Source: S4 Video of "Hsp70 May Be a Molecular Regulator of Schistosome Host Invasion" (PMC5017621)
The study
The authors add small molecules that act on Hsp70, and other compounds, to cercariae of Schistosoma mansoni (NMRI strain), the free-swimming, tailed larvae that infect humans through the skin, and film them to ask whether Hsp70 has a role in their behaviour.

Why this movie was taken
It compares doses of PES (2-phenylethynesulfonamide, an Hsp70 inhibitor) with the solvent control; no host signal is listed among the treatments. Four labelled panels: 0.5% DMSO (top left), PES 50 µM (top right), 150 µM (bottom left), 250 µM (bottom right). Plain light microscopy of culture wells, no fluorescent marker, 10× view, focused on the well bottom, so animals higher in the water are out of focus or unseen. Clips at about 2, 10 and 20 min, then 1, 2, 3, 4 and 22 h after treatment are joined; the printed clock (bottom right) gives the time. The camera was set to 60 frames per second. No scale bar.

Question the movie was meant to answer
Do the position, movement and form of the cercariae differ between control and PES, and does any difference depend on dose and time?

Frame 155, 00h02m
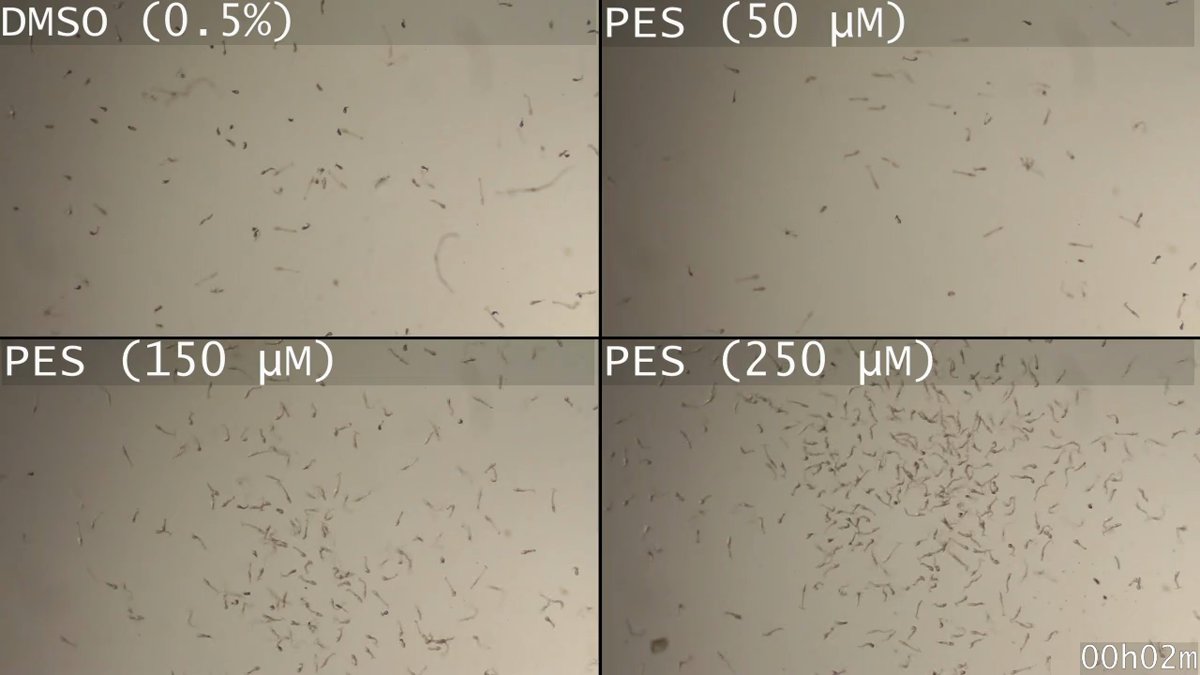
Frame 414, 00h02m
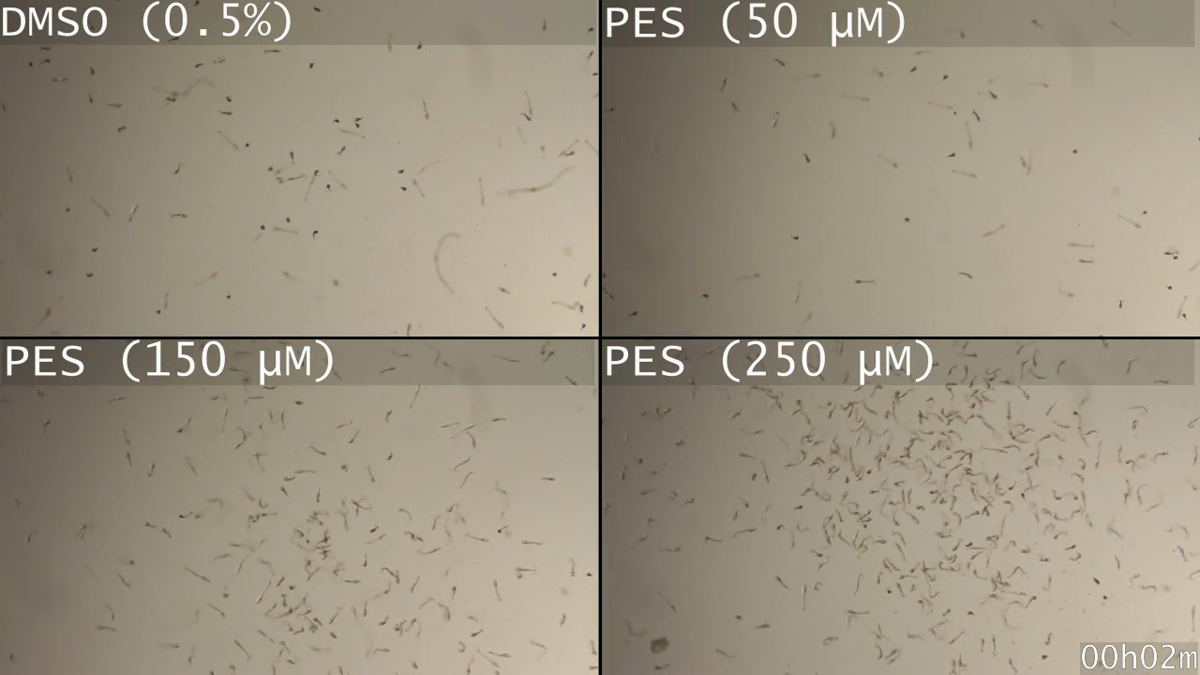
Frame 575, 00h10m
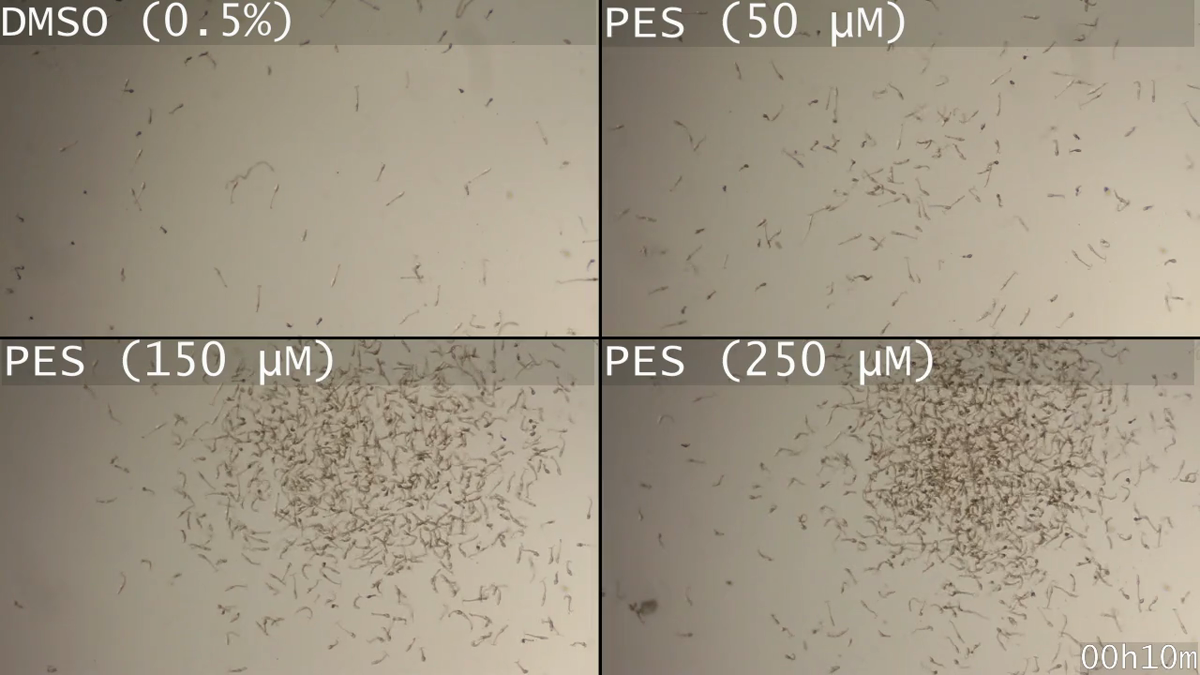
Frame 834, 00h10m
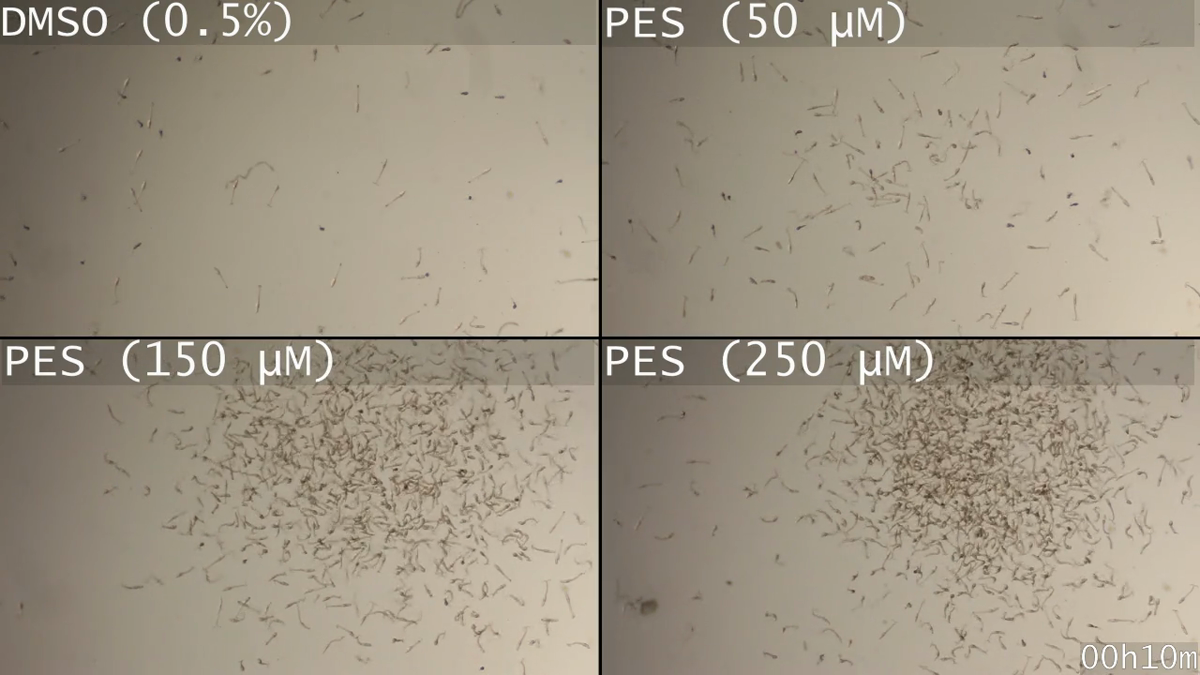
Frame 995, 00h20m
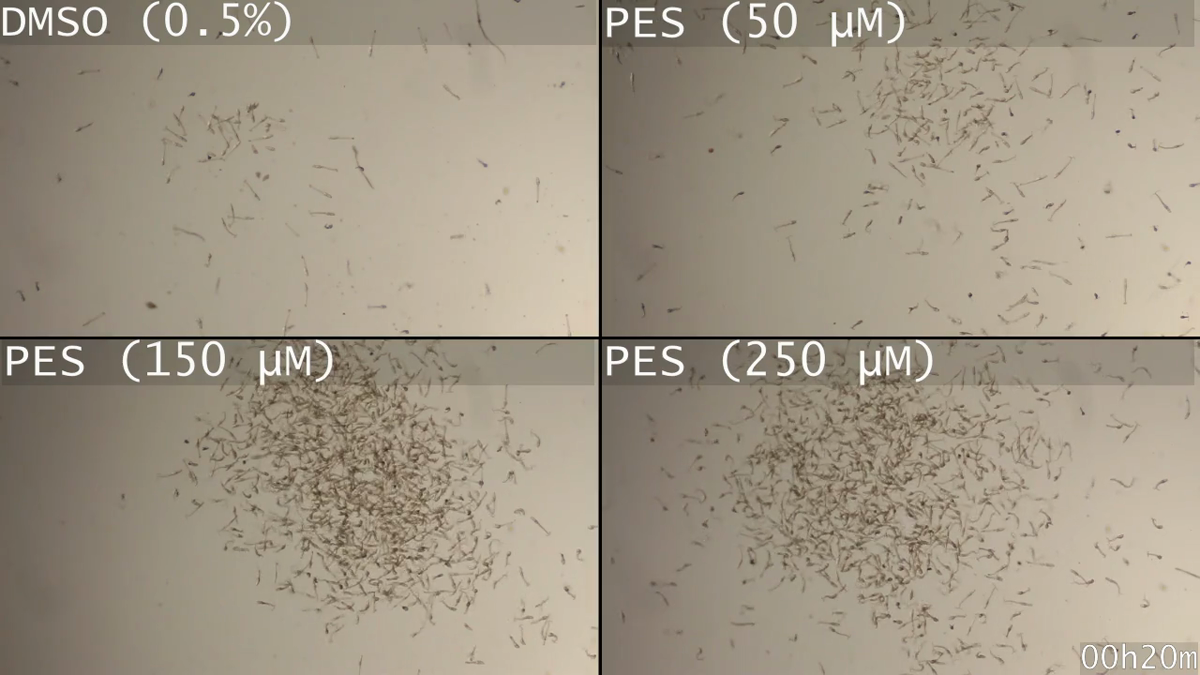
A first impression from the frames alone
The lowest dose brings larvae down and removes their resting pauses without bending them. Seen: at 50 µM the larvae gather near the bottom by 10-20 min and most shift between samples, while many DMSO larvae rest. Yet at 50 µM they stay mostly straight, tailed and able to change place. The 150 and 250 µM larvae are bent by 20 min. Known: cercariae normally alternate bursts of swimming with passive pauses. Inference: PES may first act on the switch between pausing and swimming, or on the upward bias of swimming, and only at higher exposure on posture or muscle. The larvae would then be working swimmers in a changed behavioural state. That resembles host-seeking bottom behaviour but is not proven to be it.

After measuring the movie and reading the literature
Low-dose PES larvae settle and rest more briefly
In the single well given the lowest PES dose, schistosome larvae gathered on the bottom from 10 minutes and still paused, but at four of seven times their pauses ended sooner than in the one solvent well, and by an hour more of them were bent, so the claim of abolished pauses without bending does not hold.

The evidence is one well per dose, and 50 µM PES appears in none of the other movies opened, so cause cannot be tested. Replicate wells, equal loading and a side view are missing.

Cercariae swim in bursts and pause. The first reader said that 50 µM PES brings them down, removes their pauses and leaves them straight. The pauses are not removed: at any instant 63-74% of isolated larvae at 10 min-1 h are at rest, against 76-89% in DMSO. What differs is how long a rest lasts. Fewer rests outlast twenty samples at 10 min, 20 min, 1 h and 3 h, about as many at 2 min and 4 h, and more at 2 h: shorter at 4 of 7 times. From 10 min to 1 h the 50 µM value is below 23 of 24 well-clips from the MKT-077 and 115-7c movies. Against this, untreated water larvae were more restless still at 2 min (0.06), and the 50 µM value barely fell from its own start while DMSO calmed. Crowding contributes: at 20 min, larvae with few neighbours differ little from DMSO (0.42 vs 0.53).

Settling rises from 10 min to 2.6-3.1 times the DMSO area, but at 10 and 20 min an MKT-077 well, which the paper calls inactive, shows as much. Only at 1 h does 50 µM exceed all MKT-077 wells.

Posture is control-like at 10-20 min. By 1 h, 67% are bent against 40% in DMSO, above all 8 other-movie wells; at 2 h the difference is gone, and at 3 h it is back (80% vs 52%). Among resting larvae the 1 h difference is weaker (0.57, other wells up to 0.55). So bending begins inside the reader's window. At 22 h all are immobile, and many tails look lost.

The likeliest reading (0.5, inferred) is the known PES response running more slowly. Differences between wells (0.3) could explain the early restlessness. A separate action on the pause-swim switch is not excluded (0.1). Swimming direction, upward bias and host-seeking cannot be judged from below.

The paper already says that 50 µM acts like 250 µM, later. Its six main figures, all opened, show PES at 250 µM only. Compounds that change the passive state of these larvae are known (PMC9495596). What remains new is small: rests shortened, not lost, in one well at some times. The contrast with 115-7c, whose dense bottom larvae keep long rests at 20 min and 1 h but not at 10 min, is a prompt for tracking and not a result.

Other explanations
1. Well, field or disturbance differences, not PES, cause the early part (0.30). FOR: one well; DMSO changed more than 50 µM after 2 min; water scores 0.06 at 2 min and 0.20 at 10 min; the sign reverses at 2 h; inactive MKT-077 gathers as much at 10-20 min. AGAINST: 50 µM is below 23 of 24 other-movie well-clips at 10 min-1 h, and low again at 3 h. It does not explain the 22 h outcome.
2. Crowding shortens rests (0.10 as the main cause; a part is likely). FOR: in 50 µM at 20 min, long rests fall from 0.42 with 0-2 neighbours to 0.16-0.20 with more; with 0-2 neighbours the gap to DMSO is small (0.42 vs 0.53); 115-7c 400 µM at 10 min also falls from 0.57 to 0.27 with neighbours. AGAINST: at 20 min and 1 h dense 115-7c 400 µM keeps long rests (0.54, 0.57 with 6 or more neighbours); with 0-2 neighbours 50 µM is below DMSO at 10 min (0.25 vs 0.47) and 1 h (0.28 vs 0.52).
3. A separate low-dose action on the pause-swim switch, apart from posture (0.10). FOR: control-like posture at 10-20 min with shorter rests. AGAINST: bending at the same dose by 1 h; the reversal at 2 h.
4. Paralysis and sinking at 10 min-1 h: disfavoured, since only 14-21% of the objects stay still through a clip.

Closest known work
Nearest: PMC5017621 (opened), the source. Same movie; reports slower settling at 50 µM and dose-time dependence. Left as new: rests that are shortened, not abolished, at some times in one well.
PMC9495596 (opened at passages): tracks S. mansoni cercariae in active and passive states; peptides change stopping, turning and passive behaviour. Same kind of effect; different agents, and two peptides raised passive behaviour after long exposure.
PMC6797223 (opened at passages): rotifer factor makes cercariae stop and sink, dose-dependently. Sinking is shared; activity is opposite.
PMC2632657 (opened, searched for rest terms): nothing useful returned.
Work on host attractants and pauses is recalled only; not opened, so a lead.

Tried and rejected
Raw frame difference scales with animal number; dropped. Pixel persistence mixes in crowding. Whole-clip stillness made pauses look nearly absent at 50 µM, but the instantaneous rest fraction shows most animals at rest. My first contrast, that 115-7c larvae settle straight with normal rests, was too strong: at 400 µM their bent fraction is 0.56-0.61 at 10-20 min, and rest survival at 10 min is only 0.29. Vertical direction and head-first or tail-first swimming cannot be measured here.

